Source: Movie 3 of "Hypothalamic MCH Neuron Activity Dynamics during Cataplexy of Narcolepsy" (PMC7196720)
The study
The authors use a head-mounted miniature microscope and GRIN lens to image calcium in melanin-concentrating hormone (MCH) neurons of the lateral hypothalamus in freely moving orexin knock-out mice (MCH-Cre+/-/Hcrt-/-), a narcolepsy model, while recording EEG, EMG and behavior.

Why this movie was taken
It is the raw recording from one mouse (MLCH03) during exposure to coyote urine, a predator odor used as a negative emotional stimulus. Top left: calcium movie, grayscale; GCaMP6s is expressed in MCH neurons and its fluorescence rises with calcium. The gray-scale polarity of this display is not stated, so active cells may appear bright or dark. Top right: night-vision behavior video of the tethered mouse in its cage. Below: EEG (upper) and EMG (lower) traces with a vertical playback cursor and a scrolling time axis (probably seconds; small print). Calcium was imaged at 5 frames per second; the movie plays at 8x speed. No spatial scale is given.

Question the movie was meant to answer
How does MCH neuron calcium relate to the mouse's behavior and its EEG/EMG state during predator odor exposure?

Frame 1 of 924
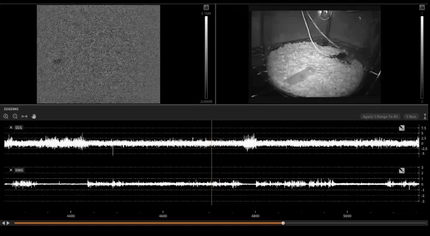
MCH neurons in the lateral hypothalamus project widely through the brain. In other recordings many are active in REM sleep, and some also during exploratory waking [PMC8019792]. Nearby orexin neurons normally stabilise wakefulness and keep REM-like muscle paralysis out of it. This mouse lacks orexin, so its states are fragile and cataplexy, a sudden loss of muscle tone while awake, can occur. GCaMP6s reports calcium entry during MCH firing, though over a second or so rather than spike by spike. The experiment asks whether a predator odor, a threat that should drive alertness and avoidance, engages these cells, and in which brain and muscle state.

At the cursor the mouse is most likely awake: its cortex produces low-amplitude EEG while its muscles keep variable tone. It sits against the far cage wall, away from a flat object on the bedding that may carry the odor, but one frame cannot establish avoidance. The MCH population shows little synchronous activity, with only one cell-sized dark patch standing out from the noise. The scale bar is bright at its high end, and in the study's undisturbed-sleep recording MCH neurons brighten during labelled REM sleep, so this cell's calcium is probably below its reference level. The traces also show that, about a minute after the cursor, tone falls and EEG amplitude then rises, suggesting a brief NREM bout, although cataplexy cannot be excluded at this scale.

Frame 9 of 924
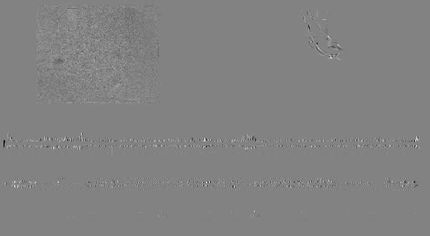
The mouse is still moving slightly, which fits the waking state inferred earlier. Its tether and the head end where the tether attaches show displacement while the rest of the cage does not, so this looks like a small head or postural adjustment rather than a run across the cage. The tether can also swing passively, so muscle drive is only probable.

The image failed to decode fully and mostly shows change between frames, so absolute calcium, EEG amplitude and muscle tone cannot be read here. Within that limit, the same cell-sized patch in the MCH field stands out again at its earlier position. That supports a real neuron rather than noise, but not whether its calcium is rising or falling. No clear synchronous response of other MCH neurons emerges, and nothing yet ties this cell to the movement or the odor.

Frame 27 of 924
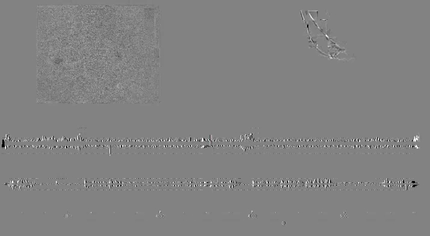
The MCH population still shows no broad, synchronous response. The cell that stood out earlier keeps its position, so its calcium probably remains below the reference level. A second cell near the centre of the field darkened partway through this interval, deepened, and has returned to background here. Because dark probably reads as low calcium, this looks like a dip in another MCH neuron rather than a burst, which would fit cells changing individually rather than as a group. The calcium display refreshes only about every 1.6 seconds, so a loss between two refreshes does not rule out a real signal, though incomplete decoding remains possible. A faint third patch is emerging on the far side and needs to persist before it counts.

The mouse's head end and tether continue to show displacement confined to the same part of the cage, consistent with small postural movements in wakefulness. The traces are scrolling, but the incomplete image prevents reading a state change from them. Nothing yet links any of these cells to the movement or the odor.

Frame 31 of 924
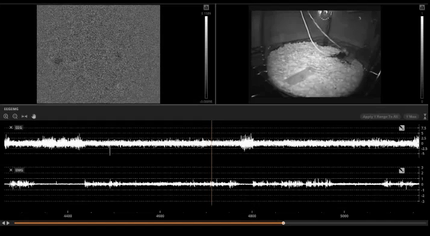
The mouse remains awake, and its MCH neurons show no population-wide response. With the full picture readable again, the cortex is producing low-amplitude EEG at the cursor while the muscles hold modest, uneven tone, the pattern of wakefulness. The mouse stays against the far wall, away from the flat object, so neither approach nor flight is visible.

Two cell-sized patches hold their positions. The stronger is the neuron followed from the start; the fainter lies across the field and was visible, weakly, in the previous frame, and that persistence suggests a second MCH neuron. Both are darker than background, so their calcium is probably below reference. Reference is likely an average over the recording, so this means less active than usual, not necessarily silent or inhibited.

The time axis places the coming loss of tone and larger EEG roughly a minute ahead, so neither cell's signal can yet be tied to that transition.

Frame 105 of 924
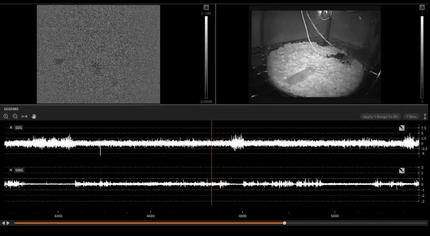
Individual MCH neurons change at different times while the mouse stays awake. Over about 20 seconds on the time axis, the cell followed from the start stays below reference, while the far-side cell fades into background early on. About 8 seconds in, the central cell brightens strongly for a single refresh of the display, under two seconds, which fits a short burst of firing. By the end the same cell is darker than background, and a weaker neighbour below it is slightly dark too. This turnover suggests independent calcium signals rather than a population response to odor.

One neuron moving both above and below reference indicates that these cells have ongoing activity that can fall as well as rise. The dark patches are therefore better read as lulls than as calcium transients.

The mouse remains against the far wall without an obvious run, its cortex producing low-amplitude EEG and its muscles modest tone. This fits quiet wakefulness, though freezing to the odor would look similar. The larger EEG is still about 40 seconds ahead, so neither the burst nor the later dip accompanies a visible state change.

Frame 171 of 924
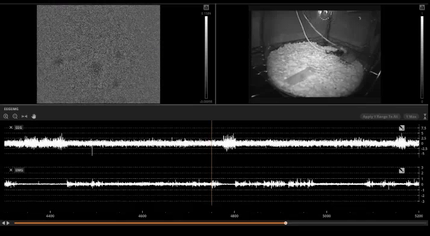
Several MCH neurons are now below their reference calcium at once, although they reached this point at different times. The first cell stays low through roughly 18 seconds of recording, while the central cell recovers, drops strongly, recovers again and drops once more. The far-side cell also dips and recovers before reaching its lowest point near the end, and the weaker neighbour below is low again. Because the patches return to the same places, noise is less likely. Changes lasting a few seconds fit separate lulls in ongoing firing better than one population-wide odor response.

The mouse stays beside the far wall, away from the flat object, making only small shifts of body and tether. Its cortex still produces low-amplitude EEG, and muscle tone is low until it starts to rise a little at the end, consistent with quiet wakefulness. These neurons may be less active while the mouse is still, but the cells' differing time courses do not establish that. Tone loss, followed by larger EEG, still lies about 20 seconds ahead.

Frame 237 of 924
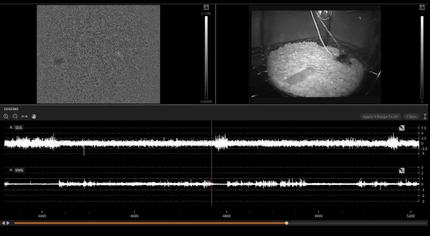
The mouse is crossing from active wakefulness into loss of muscle tone. Its muscles hold slightly raised, uneven tone for most of these 18 seconds or so, and its head and body shift near the start and again at the end, still beside the far wall. At the cursor that tone is just ending, while the cortex still produces low-amplitude EEG; the larger EEG begins several seconds later. Muscle tone dropping first, after movement, makes cataplexy more plausible than my early lean toward NREM, but settling into sleep could look the same, and posture does not separate them.

MCH neurons do not enter this transition together. The first cell stays below reference throughout. The central cell is strongly low early, recovers, dips slightly, then brightens above reference for about 3 seconds just before tone ends and is back at reference at the cursor. The far-side cell dips to its lowest about two-thirds of the way through, then turns faintly bright at the very end. So at least two MCH neurons rise, one after the other, around tone loss instead of quietening. The central cell's rise comes first and could contribute to the loss of tone, but it also brightened during ordinary wakefulness, so this timing may be coincidence.

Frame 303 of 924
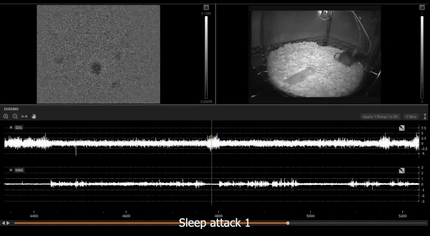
The mouse has entered a sleep attack, as the movie's own label names it. Early in these 18 seconds or so it shifts its body beside the far wall, then holds that posture. Its muscles stay nearly silent, and about 9 seconds after tone ended its cortex produces larger EEG, still ongoing at the cursor. This corrects my lean toward cataplexy: tone falling first did not separate the two. The cortex is probably slipping into NREM-like activity, although frequency is unreadable here.

The central MCH neuron brightens once, briefly, after tone has fallen, then drops below reference around the EEG rise and keeps dropping until it is the strongest departure in the field. The lower cell falls less strongly at about the same time and the far-side cell dips, while the upper one hardly changes and the first remains modestly low. These cells are therefore probably suppressed, not recruited, as large EEG develops, which would fit neurons that are quiet in NREM-like states. The central cell's fall comes several seconds after tone loss, so it did not cause it, and one episode cannot show whether it helps sleep deepen or follows the state change.

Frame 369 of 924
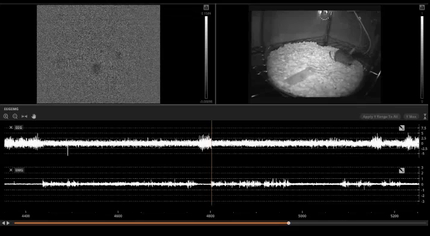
The mouse wakes from its sleep attack at the end of this interval. Its cortex sustains large EEG and its muscles stay almost silent until the cursor, where EEG shrinks and tone returns almost together, as the mouse shifts its head and body beside the far wall. The muscle silence lasted roughly 35 seconds on the time axis and the large EEG a little under 30. Unlike the staggered entry, the exit looks abrupt, probably because arousal circuits re-engage cortex and motor tone together.

The central MCH neuron stays far below reference through most of the attack, then begins to recover about 3 seconds before tone visibly returns, though it is still low at the cursor. The first cell rises almost to reference over the same period and the lower cell partly recovers, while the far-side cell dips a little further near the end, so its neighbours do not share one time course. The central cell's suppression thus spans the attack and starts to lift just before waking. It may reflect sleep lightening before the body shows it; similar recoveries in earlier wakefulness make any causal role tentative. No renewed response to the odor is evident.

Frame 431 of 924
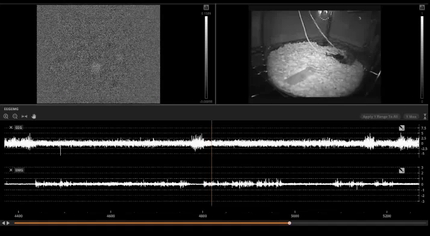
The mouse is fully awake and active, and at least two MCH neurons rise with it. Over roughly 16 seconds the cortex keeps its low-amplitude EEG and muscle tone returns strongly, then varies, as the mouse turns its head and shifts along the far wall. The bedding edge becomes ragged around it, perhaps from digging, but it does not approach the flat object.

The central MCH neuron is still below reference for about 5 seconds after tone returns. It then merges into background and, about 7 seconds after waking, brightens above it, fades and brightens several more times to the end. The far-side cell brightens at the same moments early on, about as strongly, and again more faintly at the end. The central neuron has therefore gone from suppressed in the sleep attack to active in waking. Its rise above reference lags waking, so it more likely accompanies movement or exploration than triggers arousal; an odor effect remains unproven.

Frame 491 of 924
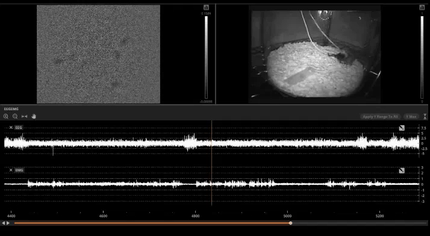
The mouse stays awake, but its MCH neurons do not keep up the calcium rise that followed waking. Over roughly 16 seconds its cortex keeps producing low-amplitude EEG and its muscles hold modest, uneven tone, while it makes small head and body shifts at the far wall without approaching the flat object.

The central cell falls to reference early and rises only once more, briefly, about 12 seconds in. Several cells on the far side then turn darker than reference, recover partly, and are dark again at the end, joined by the one on the opposite side. These neurons have gone from active to quiet within one waking state, so wakefulness alone does not set their firing. They may follow brief exploratory movements, although brain motion could also shift the signal. Dark patches in waking as well as sleep also weaken any reading of the central cell's earlier suppression as sleep-specific. Nothing here suggests a sustained odor response.

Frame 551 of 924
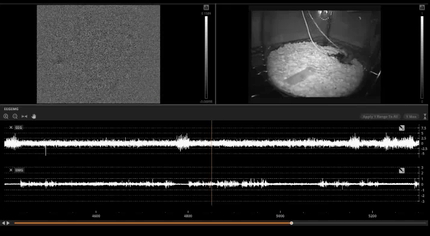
The mouse stays awake, and its central MCH neuron fires in separate bursts rather than having gone quiet after waking. Over roughly 16 seconds, the cell brightens within a few seconds to its strongest level so far, fades, then brightens again about halfway through. This second burst is weaker but longer, about 4 seconds, and ends at background. That pace fits short GCaMP6s transients.

The far-side cells lose their dark contrast early, and one turns faintly bright with the central cell's first burst. The cell on the opposite side weakens briefly at that burst but is at its darkest during the second, and lightens again only toward the end. Such different signals within one state argue against a whole-field brightness change and suggest that individual MCH neurons receive different inputs, although local tissue motion remains possible.

The cortex keeps producing low-amplitude EEG and the muscles intermittent tone, while the head and tether shift slightly beside the far wall. The first and stronger burst falls in a lull of muscle tone, whereas the second begins about when tone picks up, so movement does not explain both. No approach to the flat object or group odor response is visible.

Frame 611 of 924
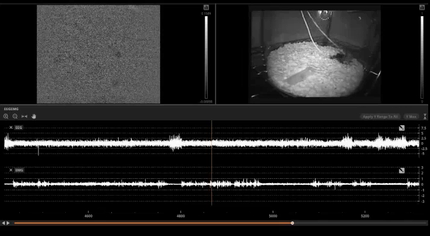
The central MCH neuron fires another pair of brief bursts during continued wakefulness. It blends into background for the first third of these 16 seconds or so, dips for about a second, then brightens about two-thirds of the way through. It partly fades, brightens again some 4 seconds later and drops to just below background at the end. This repeats the earlier burst-like pattern, so the cell is recruited intermittently within one state.

The far-side cell is dark at the first central peak but turns faintly bright with the second, then is dark again at the end together with its lower neighbour. The opposite-side cell is dark early, weakens, and is darkest around the second peak. These mixed signs again argue against a shared population response, although local tissue motion or background correction could exaggerate them.

The cortex keeps producing low-amplitude EEG, and the mouse makes small head and tether shifts beside the far wall without approaching the flat object. Larger muscle bursts begin around the time of the second central peak, and a few seconds after the first. The cell may be engaged as movement starts, but one pairing could be chance; an odor response remains undemonstrated.

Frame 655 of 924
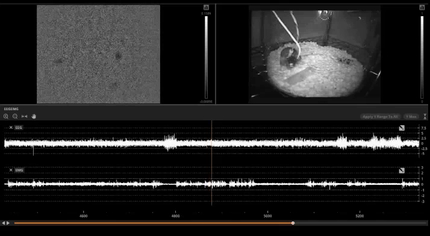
The mouse switches from small movements in place to locomotion, without a clear calcium rise in its MCH neurons. In about 11 seconds it emerges from its spot at the far wall, crosses the bedding in the second half, then turns so that its head faces the near side, close to the flat object. Its muscles produce bursts of tone and its cortex keeps low-amplitude EEG, as expected of active waking. If the object carries the odor, this approach weakens a reading of steady avoidance and may be investigation, though sniffing is not resolved.

The far-side MCH cell and its lower neighbour are dark before departure, then partly lighten as walking starts. Late in the crossing the central and far-side cells are dark; at the turn the far-side cell is strongest, joined by the opposite-side cell, while the central one fades. These neurons come back toward reference as walking starts, then dip unevenly, though locomotion could shift the tissue or its focus. The central cell dips rather than bursts during the crossing, so its firing is not simply tied to locomotion.

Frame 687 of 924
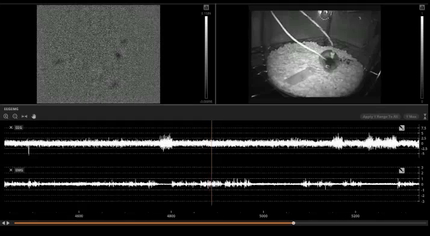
The mouse is exploring actively, and several MCH neurons now share a sustained fall below reference. Over about 10 seconds it turns back and forth beside the flat object, then in the last few seconds crosses to the opposite side of the cage, stopping beside a dark patch on the bedding. Its muscles keep bursting and its cortex holds low-amplitude EEG, as in active waking. Leaving the object could be avoidance, but the brief stay and turning fit exploration equally well.

The far-side cell stays darkest throughout. Its upper neighbour emerges within the first couple of seconds, and with the lower and opposite-side cells it remains visible through turns and crossing. Fixed positions through such different movements make sideways tissue motion unlikely, though a lasting change in focus could still contribute. These cells are probably less active together during exploration, while the central cell brightens modestly for about 3 seconds in the second half, so the fall is not shared by all. In this study's milk recording, which shows what appears to be the same field, the far-side and lower cells also fall when the mouse becomes active, so the change need not reflect the odor.

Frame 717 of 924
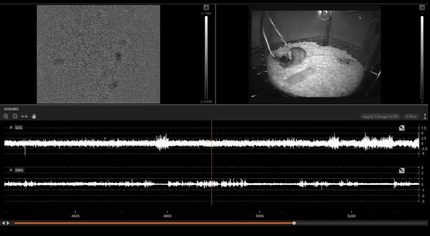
The mouse keeps exploring, while its MCH neurons split between a sustained fall and one cell that switches rapidly. Within about 8 seconds it leaves the dark bedding patch, swings its head close to the flat object, turns away within a second or two, then travels along the far wall to the other side. Cortex and muscles stay in the active-wake pattern. The brief approach and turn resembles investigation followed by withdrawal, but sniffing and odor are unconfirmed.

The far-side, lower and opposite-side cells stay dark throughout, while the upper neighbour becomes faint. This supports a sustained drop in their calcium during exploration, with no clear step at the object. The central cell brightens before the approach, loses that brightness, turns dark as the mouse turns away, brightens during the wall run and is back at background by the end. It keeps the same position when bright and when dark, which favours brief firing bursts and lulls over sideways tissue motion. With the display refreshing only every 1.6 seconds or so, each burst is barely resolved.

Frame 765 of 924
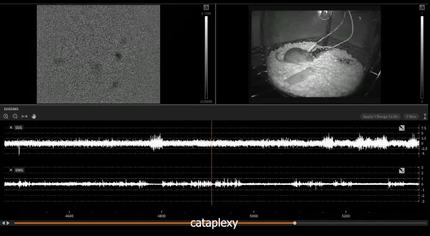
The mouse may just be entering cataplexy, a collapse of muscle tone during otherwise active waking. Over about 12 seconds it circles the cage, swings past the near side with its head toward the flat object, returns to the far wall and turns around. The movie's cataplexy label appears while it is still repositioning, so the label precedes visible immobility. Only at the end do its muscles meet a gap of several seconds between bursts, while its cortex keeps low-amplitude EEG. That pairing differs from the sleep attack, in which EEG enlarged. Without orexin, motor-inhibitory circuits probably override tone in an awake brain; emotional arousal could be the trigger, but odor is unproven.

The central MCH neuron brightens early and again, more weakly, midway through the movement, with a dark dip between, then drifts below reference and is dark as the gap approaches. Because it dipped just as far while the mouse was walking, this darkness is no marker of tone loss. The upper neighbour also darkens; the far-side, lower and opposite-side cells stay dark throughout, so they do not mark onset either.

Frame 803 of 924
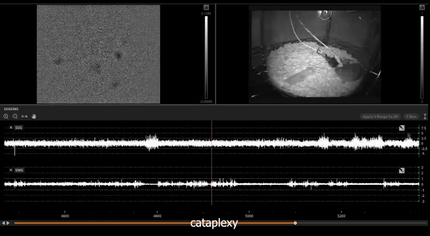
The mouse collapses briefly and recovers within about 10 seconds. It crosses to the opposite side and sinks into a rounded, head-down posture, held for roughly 6 seconds with only a small shift or two. Its muscles stay nearly silent for about 7 seconds while its cortex keeps low-amplitude EEG; tone then returns as it moves its head and turns toward the far wall. Silent muscles without enlarged EEG support cataplexy over another sleep attack, although the episode is shorter than the 10 seconds often required in mice [PMC7173968], and a grooming pause or freezing could look similar.

MCH neurons do not share one cataplexy response. The upper neighbour turns faintly bright as the mouse settles. The central cell is below reference in the first part of the collapse, brightens strongly for a single refresh midway, returns to reference, and darkens again as the mouse recovers. The far-side, lower and opposite-side cells stay dark throughout. Individual cells thus fire briefly, at different moments, within a collapse. The central burst coincides with a small body shift, so it may mark a moment of movement; it follows collapse and did not trigger it.

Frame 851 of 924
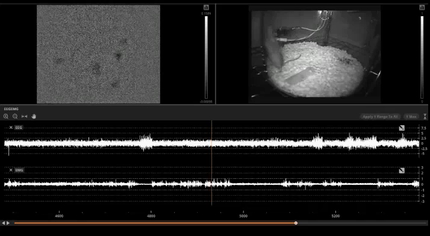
The mouse recovers fully from its brief collapse and resumes vigorous exploration, so the circuits that cut muscle tone have released completely. Within about 13 seconds the cataplexy label goes, and the mouse runs along the far wall to the other side. It then swings its head close to the flat object for a few seconds, turns away and rears against the wall. Its EMG bursts through the run and turn, then quietens for about 2 seconds around the rear. Since standing upright needs strong postural muscles, that short lull in the recorded muscle is not another collapse; the cortex keeps low-amplitude EEG. The approach and turn resemble the earlier investigation, but sniffing remains unconfirmed.

The central MCH neuron loses its dark contrast during the run, brightens modestly on arrival for about 3 seconds, then darkens again as the mouse turns away and rears. By then the upper, lower and opposite-side cells are also dark, alongside the persistently dark far-side cell, so these cells are jointly below reference during rearing. The central cell's darkness now spans sleep, tone loss and rearing, so it marks no single state.

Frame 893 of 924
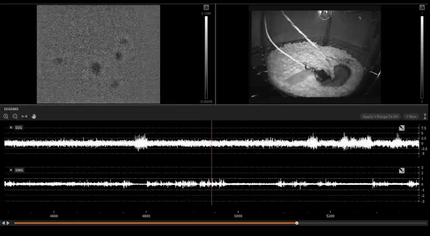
The mouse stays in active exploration, and the MCH fall seen during rearing outlasts the rear, so it is not specific to that posture. Within about 11 seconds the mouse drops from the wall, noses along the bedding edge and holds its head low there for a second or two. It then turns, crosses the cage and brings its head to the end of the flat object. Strong muscle bursts continue through the pause, easing only as it crosses, and the cortex keeps low-amplitude EEG, so the pause shows no sign of another collapse.

The central MCH neuron stays dark and deepens to its clearest at the end, but it was already distinct at the bedding edge, so approaching the object did not start the change. The far-side cell remains dark throughout, while the upper neighbour lightens during the pause and darkens again as movement resumes. These cells are probably less active together during exploration. The central cell, which had flickered above reference in earlier exploration, has now stayed low for over 10 seconds, so exploration alone does not fix its level; the odor's contribution remains unproven.

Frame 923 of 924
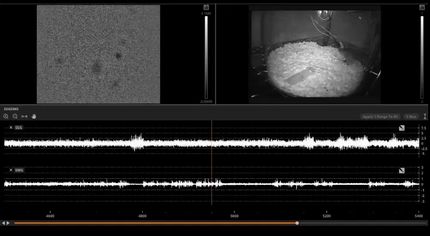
The mouse leaves the flat object and stays in active waking as the movie ends. Within about 8 seconds it turns away, travels to the far wall on the opposite side, and slows there with small shifts of body and tether. Its muscles still produce bursts and its cortex keeps low-amplitude EEG. The quick turn could be avoidance, but it repeats earlier visits that looked like investigation.

The central MCH neuron recovers slightly during the turn, is low again at the wall, then recovers partly. The far-side cell stays darkest at the end, while the upper neighbour nearly fades out. Because the central cell stays low away from the object, proximity alone does not explain it. Across the movie, MCH neurons shift individually within waking, sleep and probable cataplexy. The broadest shared change is a fall below reference once the mouse began to explore, and it is not tied to visits to the object. The traces show tone falling again roughly 20 seconds ahead without immediate EEG enlargement, which could be rest or another collapse.

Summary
MCH neurons in the lateral hypothalamus are known from other work to be active in REM sleep, with some active during exploration [PMC8019792]. Without orexin, this mouse's states are unstable. Over about 245 s (roughly 4704–4950 s on the time axis), it was awake beside the far wall until about 4767 s (frame 237). Its muscles then went silent for about 35 s; its cortex produced larger EEG about 9 s later, and it woke near 4802 s (frame 369), a labelled sleep attack. After quiet waking it began exploring around 4870–4880 s (frames 611–655). A labelled cataplexy followed near 4910 s (frames 765–803), with about 7 s of muscle silence but low-amplitude EEG, probably a short collapse. It then ran, reared and explored to the end. Bright almost certainly means higher calcium: MCH neurons brighten in labelled REM sleep in the study's sleep recording. Five cells changed mostly at different times. The central cell was suppressed in the sleep attack, burst briefly in waking, and was low again in late exploration; the far-side and lower cells fell when exploration began and stayed low.

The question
The movie answers this partly. EEG, EMG and behavior separate the states: large EEG with silent muscles in the sleep attack (frames 270–369), and low-amplitude EEG with brief muscle silence in probable cataplexy (frames 771–797). MCH calcium does not map onto them one to one. The central cell was low in quiet waking (171), sleep (283–357) and late exploration (851–923), and the far-side cell was low through exploration and collapse alike (653–923). No odor-locked group response appeared. In the study's milk recording, apparently of the same field, the far-side and lower cells also fell when the mouse became active, so that fall is probably not specific to the odor. The odor source and a within-movie control period are missing, and one episode of each kind cannot establish a state relationship.

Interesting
First, the central cell fell below reference around the EEG rise, about 8 s after tone ended, and began to recover about 3 s before tone returned (frames 261–369). It was probably suppressed in NREM-like sleep rather than recruited. Moderate confidence for the fall, low for any role; align ΔF/F to many attacks, then activate MCH neurons optogenetically during them.

Second, the central cell brightened for about 3 s just before tone ended (frames 227–237), and once for a single refresh midway through the probable collapse (785), while the far-side cell stayed low in that collapse. In the milk cataplexy the same cell instead dropped from its exploratory level to just below reference. MCH neurons may be diverse during tone loss, although each event occurs once and the second coincides with a small body shift. Low confidence; track identified cells across many motion-corrected cataplexies and map their projections.

Third, several cells were low together through exploration, including visits to the flat object, and this outlasted rearing (frames 653–717, 851–893). By contrast, a neuron between the central and far-side cells that was strongly bright while the mouse explored in the milk recording showed no clear signal here. Different MCH neurons may be engaged by reward and threat. Moderate confidence for the shared fall, low for its cause, because a focus change at movement onset is not excluded; compare milk, neutral and predator odors in the same cells, plus a calcium-independent fluorophore.

